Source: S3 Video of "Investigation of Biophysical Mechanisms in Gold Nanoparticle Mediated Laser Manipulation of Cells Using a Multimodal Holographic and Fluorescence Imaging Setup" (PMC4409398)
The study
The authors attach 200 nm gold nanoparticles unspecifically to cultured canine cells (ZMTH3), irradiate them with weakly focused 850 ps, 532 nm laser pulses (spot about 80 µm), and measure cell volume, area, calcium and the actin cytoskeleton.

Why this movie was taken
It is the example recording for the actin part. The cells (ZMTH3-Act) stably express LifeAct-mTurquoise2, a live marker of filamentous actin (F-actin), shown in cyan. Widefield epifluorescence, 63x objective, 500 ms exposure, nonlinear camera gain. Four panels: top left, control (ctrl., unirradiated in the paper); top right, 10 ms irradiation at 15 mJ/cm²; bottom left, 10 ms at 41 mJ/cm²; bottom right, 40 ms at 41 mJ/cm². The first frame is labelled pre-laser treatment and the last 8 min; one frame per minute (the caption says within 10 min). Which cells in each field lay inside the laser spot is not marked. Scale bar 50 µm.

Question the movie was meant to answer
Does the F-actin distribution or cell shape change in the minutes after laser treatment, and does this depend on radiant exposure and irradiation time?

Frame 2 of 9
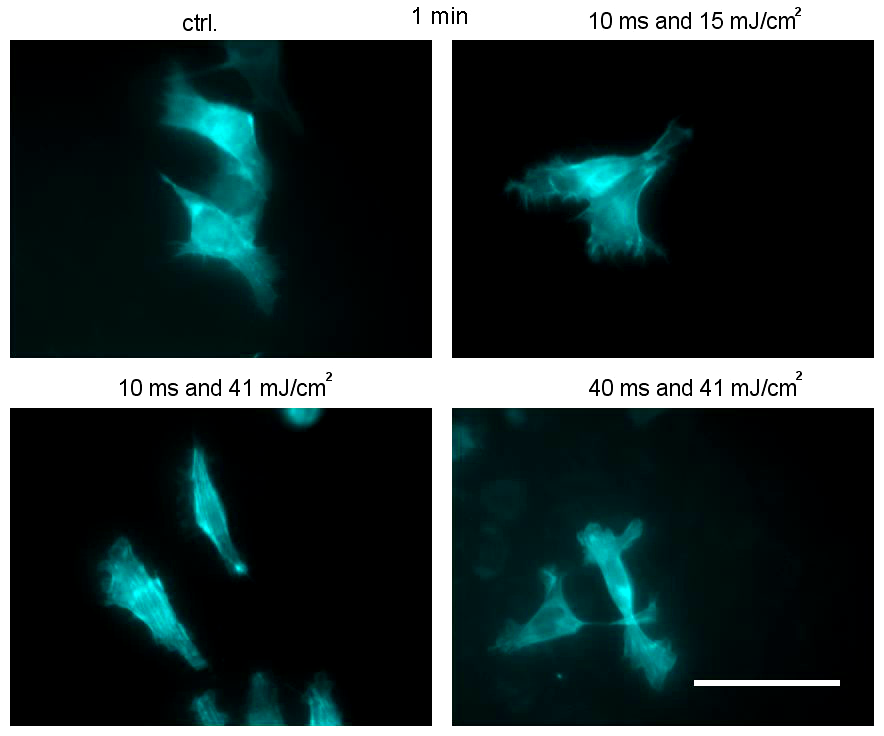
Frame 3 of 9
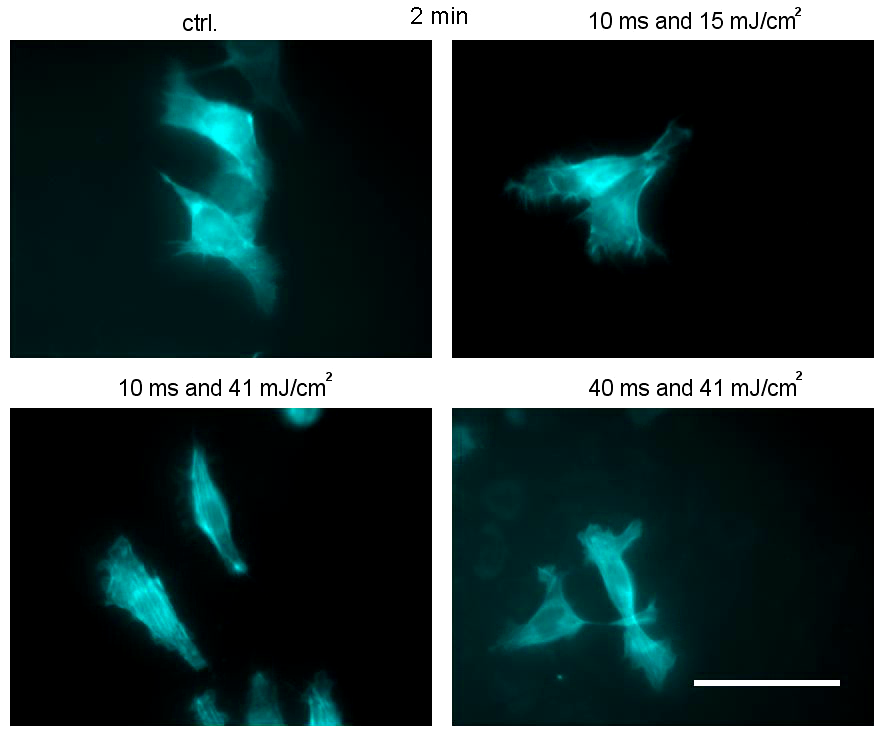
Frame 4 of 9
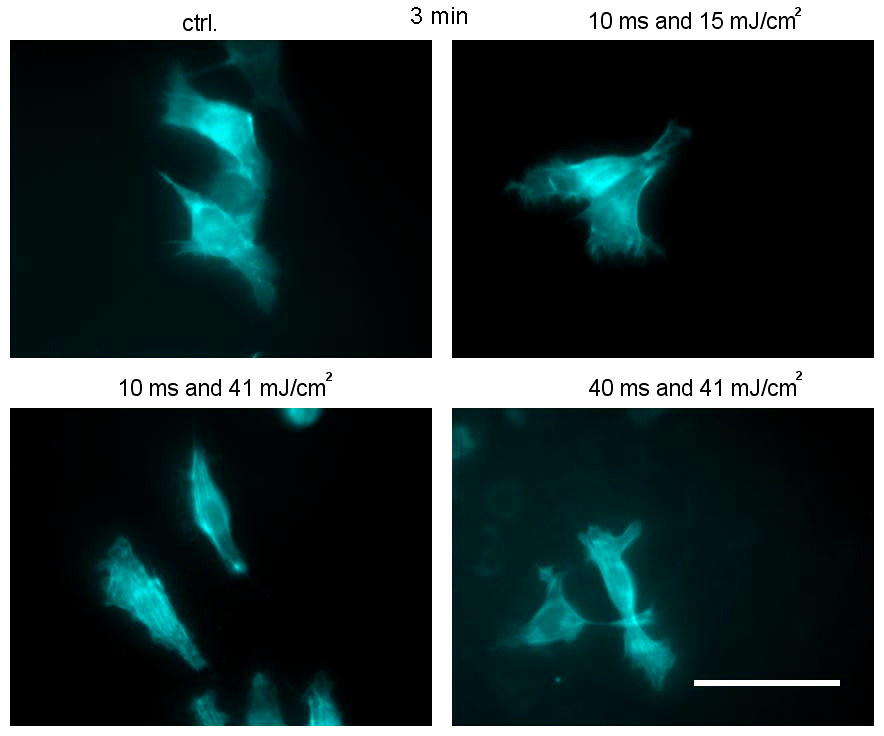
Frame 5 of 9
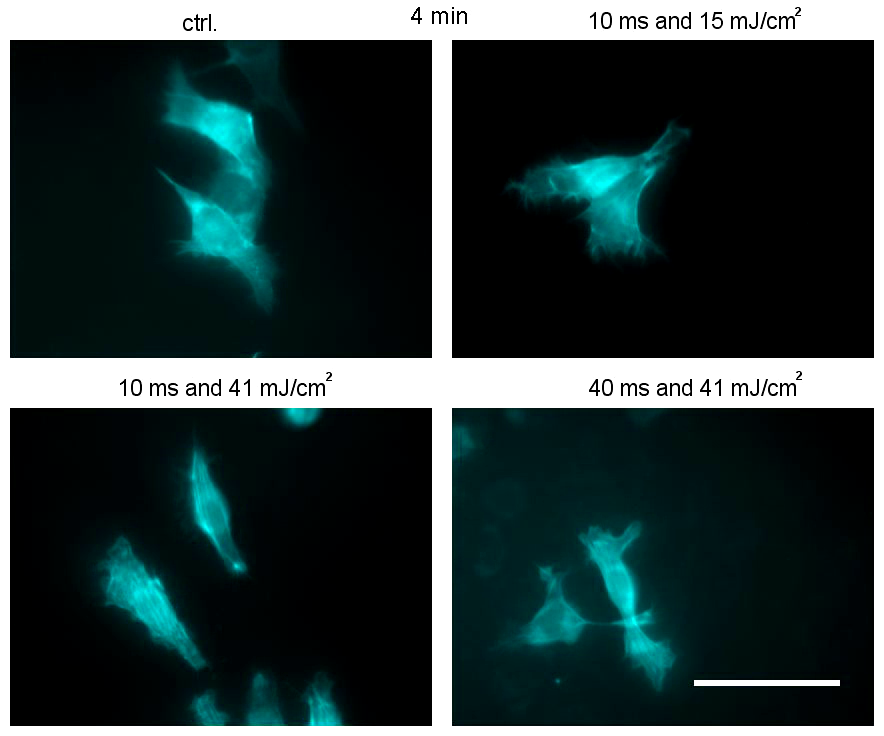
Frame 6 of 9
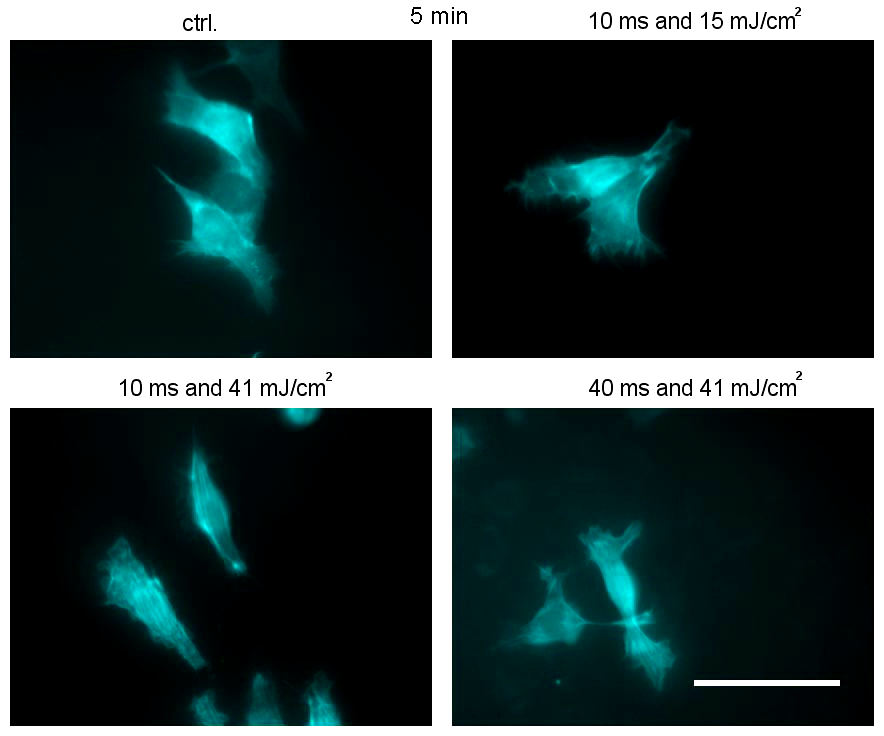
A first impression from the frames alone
Two joined cells lose edge and body organisation in opposite orders. Seen: the triangular cell fails first at its edge, with the outer arm fading from 2 min and withdrawn by 3 min, yet it keeps a dim nuclear oval until about 6 to 7 min. The waisted cell's body smooths and its nuclear oval fills by 5 min, while its lobes fade without clear withdrawal. A single dose-driven sequence should put one cell ahead in both respects. Inference: edge retraction and body smoothing may be separate processes, such as adhesion release versus filament disassembly or swelling. The roughly 2 min lag in body smoothing could also come from different particle loads, or from a signal passing between the cells through the strand or medium. The strand makes a relay conceivable but does not show one.

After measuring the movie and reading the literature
Injured cell pair: edges together, bodies staggered
In one pair of cells given the strongest laser dose, both cells begin losing actin at their edges at about 2 minutes, but their bodies turn smooth about 2 minutes apart, so the pair shares one order rather than two opposite ones, although a cell in another field did smooth before its edge faded.

What the question needs most cannot be tested here: particle load, beam position, calcium and permeability were not recorded for these cells. What can be tested is timing, and there the first reader is half right.

In the strongest-dose field, the triangular cell's left arm dims from 2 min and its bright part pulls in by about 6.5 µm by 4 min, leaving a faint fringe. Its nucleus stays a dim oval until 6 min and then fills. The waisted cell's body smooths and its nuclear area brightens earlier: half-rise 4.4 min against 6.4 min. This 2-min offset exceeds measurement jitter. Control and 15 mJ/cm² cells (0 of 3) do not lose body texture.

The triangular cell does not lead at the edge. Averaged over each cell's edge regions and corrected by control edges, both cells fall below 90% at 2.1 min. The triangular cell's own two arms differ far more than the cells do. The waisted cell also withdraws partly at 3 min, although its outer fringe stays. Within this pair, both cells go edge first and body second, so opposite orders are not there.

The other high-dose field changes the wider answer. Of four cells at 41 mJ/cm², two are edge-first (this pair), one changes edge and body together at 6-7 min, and one loses body texture by 1.9 min with little edge loss until 5 min or later. That counts against a fixed sequence and gives some support to the reader's inference that edge loss and body smoothing are separable. It is weak: one body-first cell, a different irradiation time, one frame per minute, and texture that a focus change could lower, although its neighbour in the same field kept most of its texture. In the pair, the waisted body also widens at 2 min, so 'edge first' depends on the threshold chosen.

The best reading is one injury with loosely coupled consequences, timed by local damage, thickness and attachment. The paper's own data show strong cell-to-cell variation: coherency at 8 min, propidium uptake and about 40% viability. A relay through the strand is not supported: edges respond together, companion calcium waves take seconds, and the strand does not change.

The source reports redistribution and loss of actin order, but not this timing. The nearest mechanism paper opened, calcium-mediated actin reset, shows actin moving from the cortex to the nuclear region after laser ablation, but faster and reversibly. What is left is a timing difference in four cells.

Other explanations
1. One fixed injury sequence, edge then body, at different speeds (about 0.25). For: both cells of the pair fit. Against: only 2 of 4 cells are edge-first, one is body-first, and edges tie while bodies differ, so one speed per cell does not fit.

2. Imaging or display artefact for the pair's 2-min body offset (about 0.05). Against: stable position and strand width, flat control ratios. Compression, nonlinear gain and the common dimming limit timing to about ±1 min.

3. Relay through the strand or medium (about 0.03). Untested here. For: calcium waves do reach non-irradiated neighbours. Against: both edges respond by about 2 min; those waves take seconds; strand signal and width do not change; the roughly 80 µm spot could cover both cells, though its position is not marked.

4. Calcium-mediated actin reset, cortex to perinuclear (about 0.05 as sole cause). For: calcium rises after irradiation at 27 mJ/cm². Against: the published reset takes about a minute and reverses; here the pair's body step comes at 4-6 min and does not reverse by 8 min.

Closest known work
- PMC4409398 (source, opened): the nearest for this injury; same cells, same loss of actin order and cell-to-cell spread. Differs: whole-cell coherency at three times, no within-cell order.
- PMC5140269 (opened by passages): nearest for mechanism. Laser ablation or calcium influx moves LifeAct-labelled actin from cortex to perinuclear/ER region and spreads to neighbours. Differs: about a minute, reversible, periphery and centre near-simultaneous.
- PMC9558009 (opened by passages): NMDA or ischaemia depolymerises spine actin while filaments build in shaft and soma in under 5 min. Differs: neurons, real filaments, concurrent.
- PMC5832802 (opened by passages): sonoporation with cytoskeleton loss in the cell beside a bubble but not its neighbour. Differs: tubulin, about 180 s.
- PMC3210454 (opened by passages): pneumolysin; non-permeabilised astrocytes retract, permeabilised ones round up. Differs: toxin, about 30 min.
- PMC4496347 (abstract only): bystander killing after focal photodynamic injury.
Left as new: only the within-cell timing, edge onset against body smoothing, in four cells.

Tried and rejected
- My own first conclusion, one edge-then-body sequence in all cells: withdrawn after a check (2 of 4 edge-first, 1 together, 1 body-first).
- Aligning on the debris spot: it drifts about 8.5 px while the cells move less than 1 px.
- Whole-cell coherency sums and masks: dominated by threshold and halo.
- 75th-percentile ring ratio: replaced by a mean ring with position jitter.
- Steepest-gradient edge alone: can switch between fringe and inner front.
- A flank ROI of the upper 10 ms cell brightens (1.2) instead of fading, which fits the cell widening over the box; it raises that cell's mean edge value. Its other three edge boxes still fall below 0.9 (normalised) only at 5.1 min or later.
- Strand as relay: no change seen, but minute sampling and an actin label could not reveal a signal.

